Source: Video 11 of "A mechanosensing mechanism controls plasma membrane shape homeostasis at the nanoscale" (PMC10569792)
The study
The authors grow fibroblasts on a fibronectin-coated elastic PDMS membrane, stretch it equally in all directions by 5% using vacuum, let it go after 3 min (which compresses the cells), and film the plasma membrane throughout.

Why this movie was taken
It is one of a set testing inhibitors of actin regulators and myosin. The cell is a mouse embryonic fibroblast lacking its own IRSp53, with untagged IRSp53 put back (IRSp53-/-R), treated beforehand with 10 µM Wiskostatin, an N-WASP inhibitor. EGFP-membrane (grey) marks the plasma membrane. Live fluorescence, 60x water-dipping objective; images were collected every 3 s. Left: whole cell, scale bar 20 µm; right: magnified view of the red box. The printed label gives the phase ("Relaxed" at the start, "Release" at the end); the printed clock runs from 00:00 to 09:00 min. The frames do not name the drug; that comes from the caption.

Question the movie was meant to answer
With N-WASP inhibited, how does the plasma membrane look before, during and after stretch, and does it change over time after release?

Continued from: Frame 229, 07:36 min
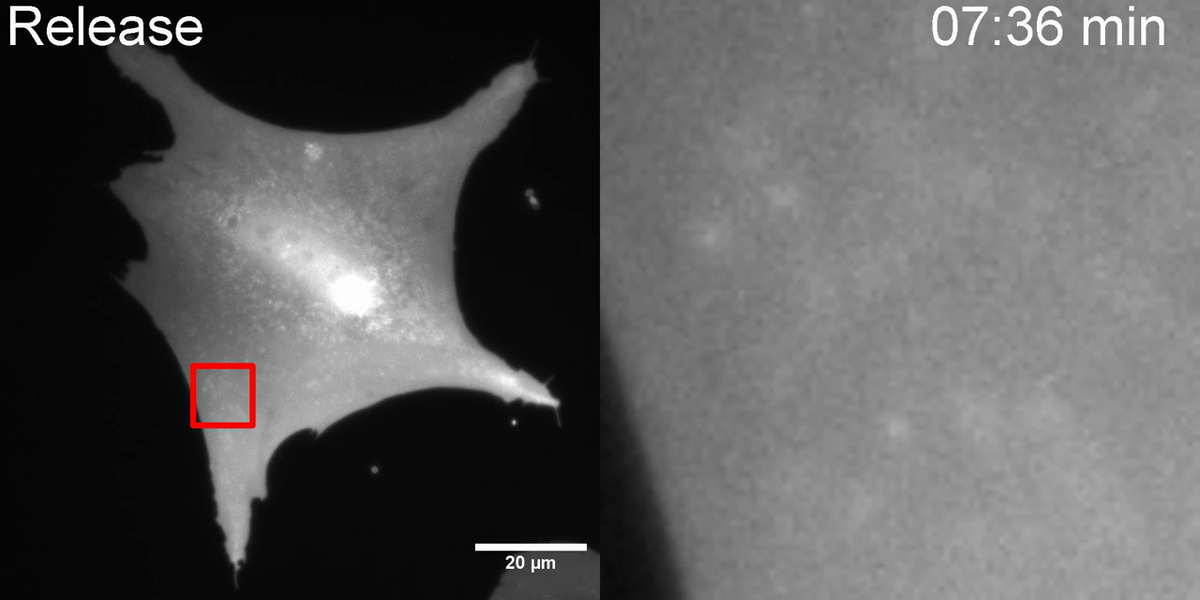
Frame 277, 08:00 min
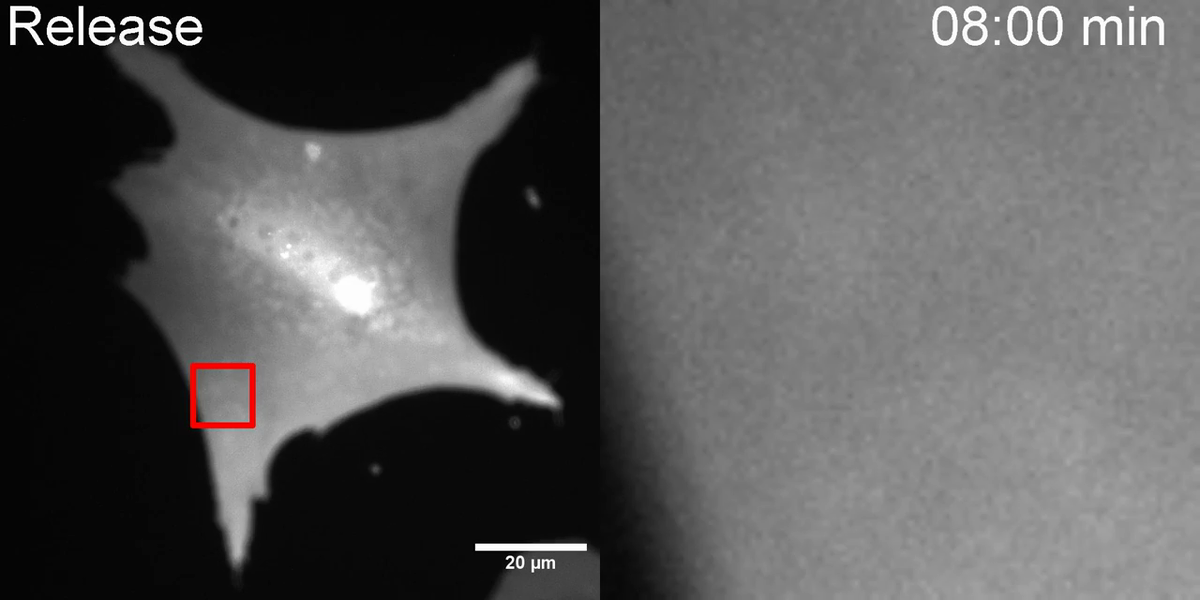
The longest-lived of the fibroblast's release spots now fades out: in the magnified lamella, the compact EGFP-membrane spot nearer the tail weakens from about 07:42 and sinks into the mottling by 07:57, nearly two minutes after release. The pair farther from the tail is still detectable in those frames, so a slight softening of focus is probably not the whole explanation. Both members of the pair creep tailward by roughly half a micrometre and separate a little. That slow, uneven motion again favours vesicles or small structures moving near the cortex over folds fixed in the sheet, although their low contrast makes the tracking uncertain.

The completely smooth lamella at 08:00 should not be read as final resorption: the cell edge and fine tip processes blur while vacuole-like spots above the nucleus sharpen, so focus has probably shifted higher in the cell. The cell's overall outline and adhesion-anchored tips hold, with no retraction or clear respreading. With N-WASP inhibited, the cell therefore still shows near-complete recovery, but the fate of the pair cannot be judged in this last frame.

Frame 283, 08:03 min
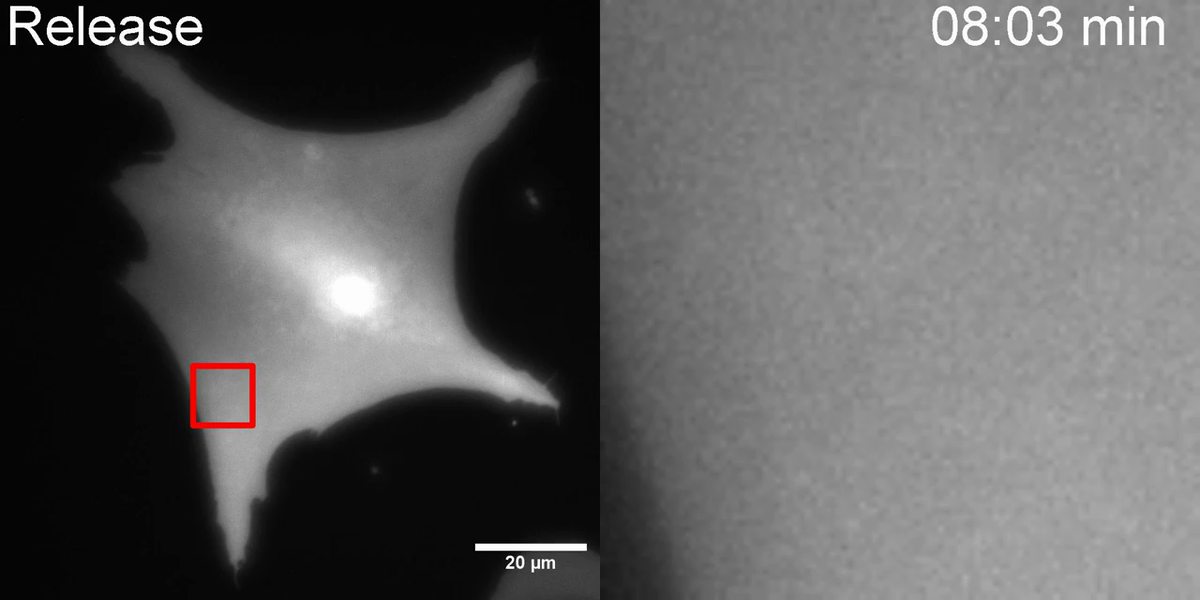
The cell shows no clear biological change over these three seconds, and this frame cannot show one in the membrane. Its concave edges and anchored tips hold their places, so adhesion and contractility probably remain balanced. The perinuclear vesicles and dark, vacuole-like spots could not all have disappeared so fast; they dissolve into haze together with the cell margin, while particles on the PDMS are compact but dim. Focus has therefore probably swung past the lamella to the other side, toward or below the substrate.

The even EGFP-membrane signal in the magnified lamella is thus a product of defocus, as at 08:00, and says nothing about whether the last weak spots remain. The conclusion that bulk flattening proceeds with N-WASP inhibited rests on the sharp frames before 08:00.

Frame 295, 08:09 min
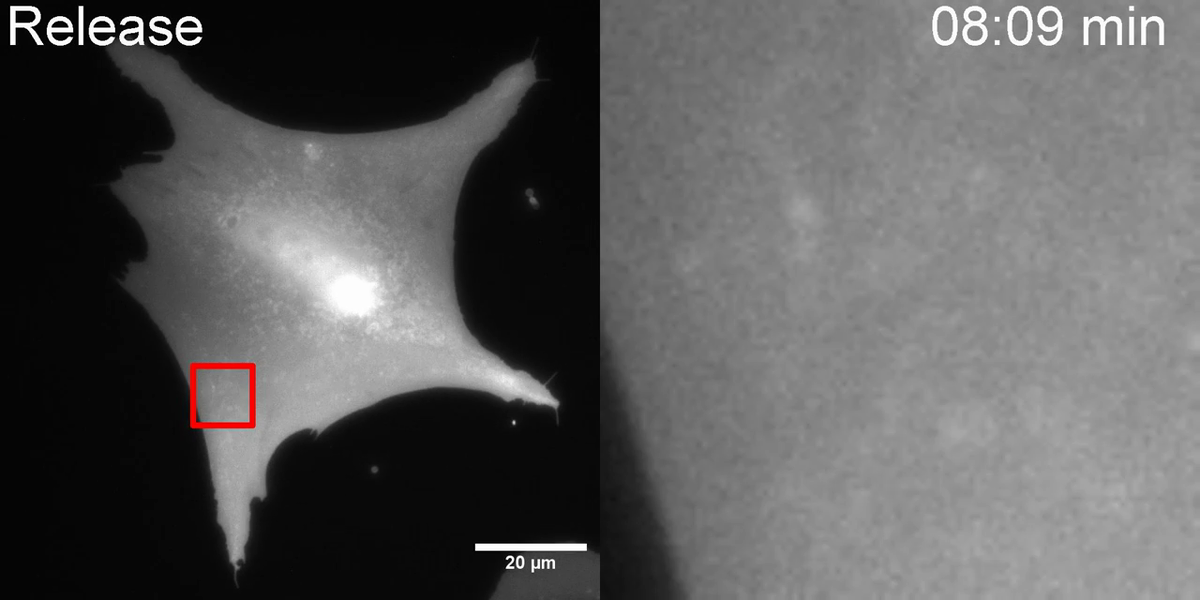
The cell still carries a few weak EGFP-membrane spots more than two minutes after release, but the longest-lived release spot is gone. In the magnified lamella, the compact spot farther from the tail reappears at 08:06 and is distinct by 08:09, with a fainter one closer to the cell edge. Both lie within about 0.2 µm of where they were last seen before the blur, so they are very probably the same pair. The cell edge, tip processes and perinuclear vesicles sharpen with them, so the pair is coming back into focus, not newly buckling.

The spot nearer the tail does not return with them; only diffuse mottling lies near its old position. Its fading before 08:00 was therefore probably real clearance, about two minutes after release. That matches the roughly 2 min seen for reservoir resorption in other mouse fibroblasts (PMC4490354).

The spots left are far fewer and weaker than at release. Bulk resorption under Wiskostatin stands, with a small remainder that may be vesicles or stable folds. The outline and anchored tips hold.

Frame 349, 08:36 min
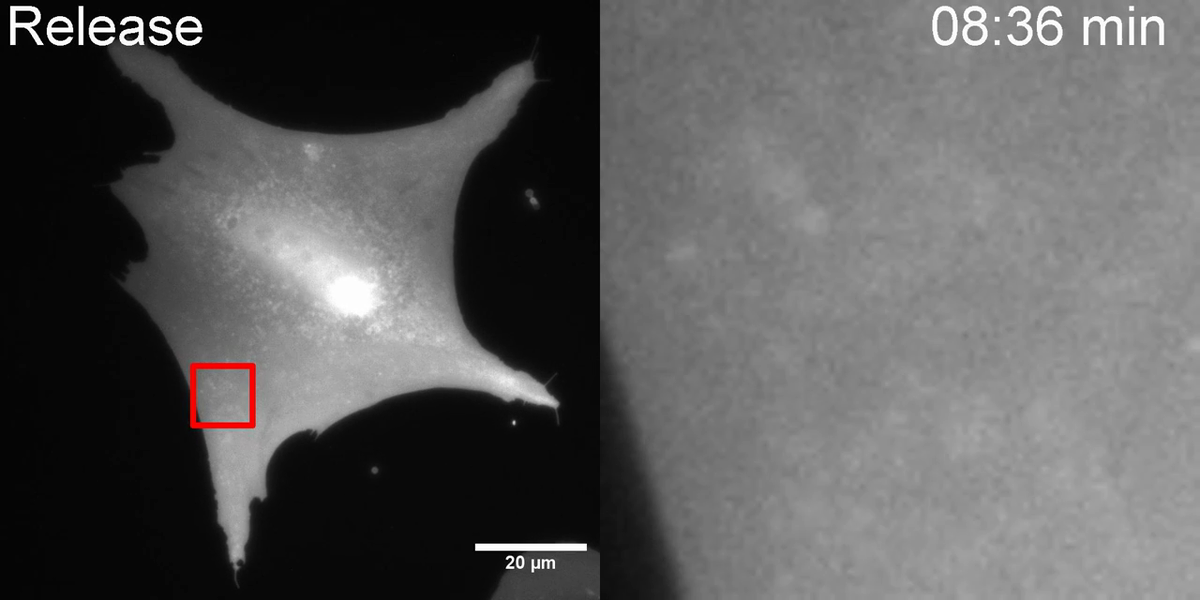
The cell holds its recovered, nearly smooth surface, with only slight rearrangement of the last structures and no renewed buckling. In the magnified lamella, the compact EGFP-membrane spot farther from the tail persists but loses some contrast, while a diffuse patch beside it, visible from about 08:18, now forms a faint streak leading to it. The weaker spot close to the cell edge flickers, then looks more compact after 08:27 and shifts slightly away from the tail, while its brighter neighbour shifts slightly tailward. These shifts are only a few tenths of a micrometre, but their opposite directions weakly favour vesicles or small membrane structures moving independently over folds carried together by the sheet. The streak could be a tubular membrane, a small ruffle or simply mottling.

The concave edges and anchored tips do not move, so the cell is probably back in mechanical balance. More than two and a half minutes after release, recovery under Wiskostatin has been sustained, though this adds no further test of N-WASP's role.

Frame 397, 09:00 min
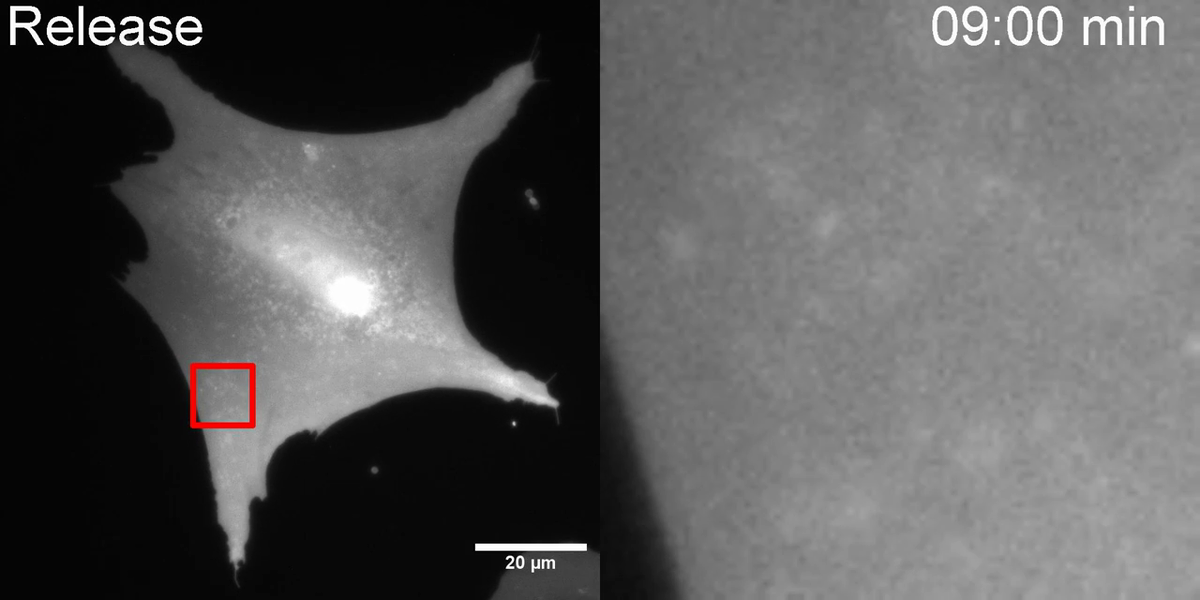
The fibroblast ends the movie in a steady, recovered state, its plasma membrane nearly smooth three minutes after release. In the magnified lamella, the compact EGFP-membrane spot farther from the tail persists, brightening and dimming without a trend and shifting inward by only about 0.3 µm. Its fainter neighbour near the cell edge stays in place and ends more diffuse. The streak I noted at 08:36 separates from the spot within seconds and fades into mottling, so a stable tubule is now unlikely. These remnants are probably submembrane vesicles or small stable folds, which this marker cannot distinguish.

The concave edges and anchored tips hold, with the thin processes still extended, so adhesion and contractility probably remain balanced.

With Wiskostatin present, then, this cell formed dot-like folds on release and flattened most within about a minute. In the companion movie of the same cell type treated with CK-666, an Arp2/3 inhibitor, most spots are still there at 09:00. If both drugs worked, resorption needs Arp2/3 more than it needs N-WASP, and another Arp2/3 activator, perhaps WAVE, probably suffices. Wiskostatin also has targets beyond N-WASP (PMC2527559), although off-target harm would be expected to hinder recovery rather than permit it. One cell per drug, without an untreated control of this cell type or proof of inhibition, cannot exclude a modest effect on rate.

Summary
This fibroblast's plasma membrane rides on an actin cortex anchored to the PDMS, so when the substrate changes area, the membrane must too. At rest (00:00 to 02:00), EGFP-membrane was smooth on the small scale. A 4.8% linear stretch (03:00) carried the anchored corners outward; the lamella near the tail dimmed, and notches and a gap opened at several tips, then the cell held nearly steady. On release (06:00) the substrate recoiled fully, the footprint ended about 3% below rest, and dot-like spots appeared across much of the lamella, probably reservoirs storing excess membrane by passive buckling. They dimmed in place within 15 s, and most were gone by 06:42. Meanwhile thin lamella refilled the torn corner, closing its gap by about 07:00, and fine, probably filopodial, processes grew from several tips. The longest-lived spot nearer the tail faded by about 08:00. Focus drift hid the lamella at 08:00 to 08:03, but sharper frames from 08:09 to 09:00 confirm a nearly smooth membrane with a few weak spots, perhaps vesicles. Reservoir resorption in mouse fibroblasts is known to need ATP and actin (PMC4490354); regulators other than N-WASP probably acted here, although passive flattening may have contributed.

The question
With N-WASP inhibited, the plasma membrane is smooth before stretch (00:00), stays smooth while stretched (03:00 to 05:00), and forms many dot-like structures on release (06:00). It does change afterwards: most spots fade in place by 06:42, spot density is back near its resting level by about 07:00, and only a few weak spots remain at 09:00. The movie answers this descriptive question clearly for this cell; the defocused 08:00 and 08:03 frames should not count as evidence. It answers N-WASP's role only partly. Near-complete recovery argues against a strict requirement. Companion movies support this: spot contrast falls here about as fast as in the untreated human fibroblast (half within roughly 15 to 25 s), whereas with the Arp2/3 inhibitor CK-666 many spots persist to the end. But the human cell is a different cell type, each movie shows one cell, and inhibition is not demonstrated, so a modest delay cannot be excluded.

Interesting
1. The tips that opened during stretch refilled by about 07:00, starting within seconds of release, and thin processes grew outward from several of them. The initially brightest tip, the one that tore, ended dimmer. The cell may spend freed membrane on new lamella and filopodia between surviving adhesions without N-WASP. The refilling and growth are clear; the mechanism and how much membrane they absorb are guesses. Image actin and paxillin, with Arp2/3 or formin inhibitors.

2. Neighbouring spots had different lifetimes: some faded within 20 to 40 s, while one lasted nearly two minutes. Fold size or local cortex activity may set the rate. I am fairly sure of the difference, unsure of the cause. Track many spots with an actin reporter and estimate their initial size.

3. Two weak spots persisted after bulk resorption and drifted independently, by several tenths of a micrometre over tens of seconds; one sits close to where a release spot had been. They could be vesicles, perhaps endocytosed membrane, or stable folds. Confidence in their identity is low, given low contrast. Test with TIRF, an extracellular quencher or pH-sensitive surface label, and endocytic markers.

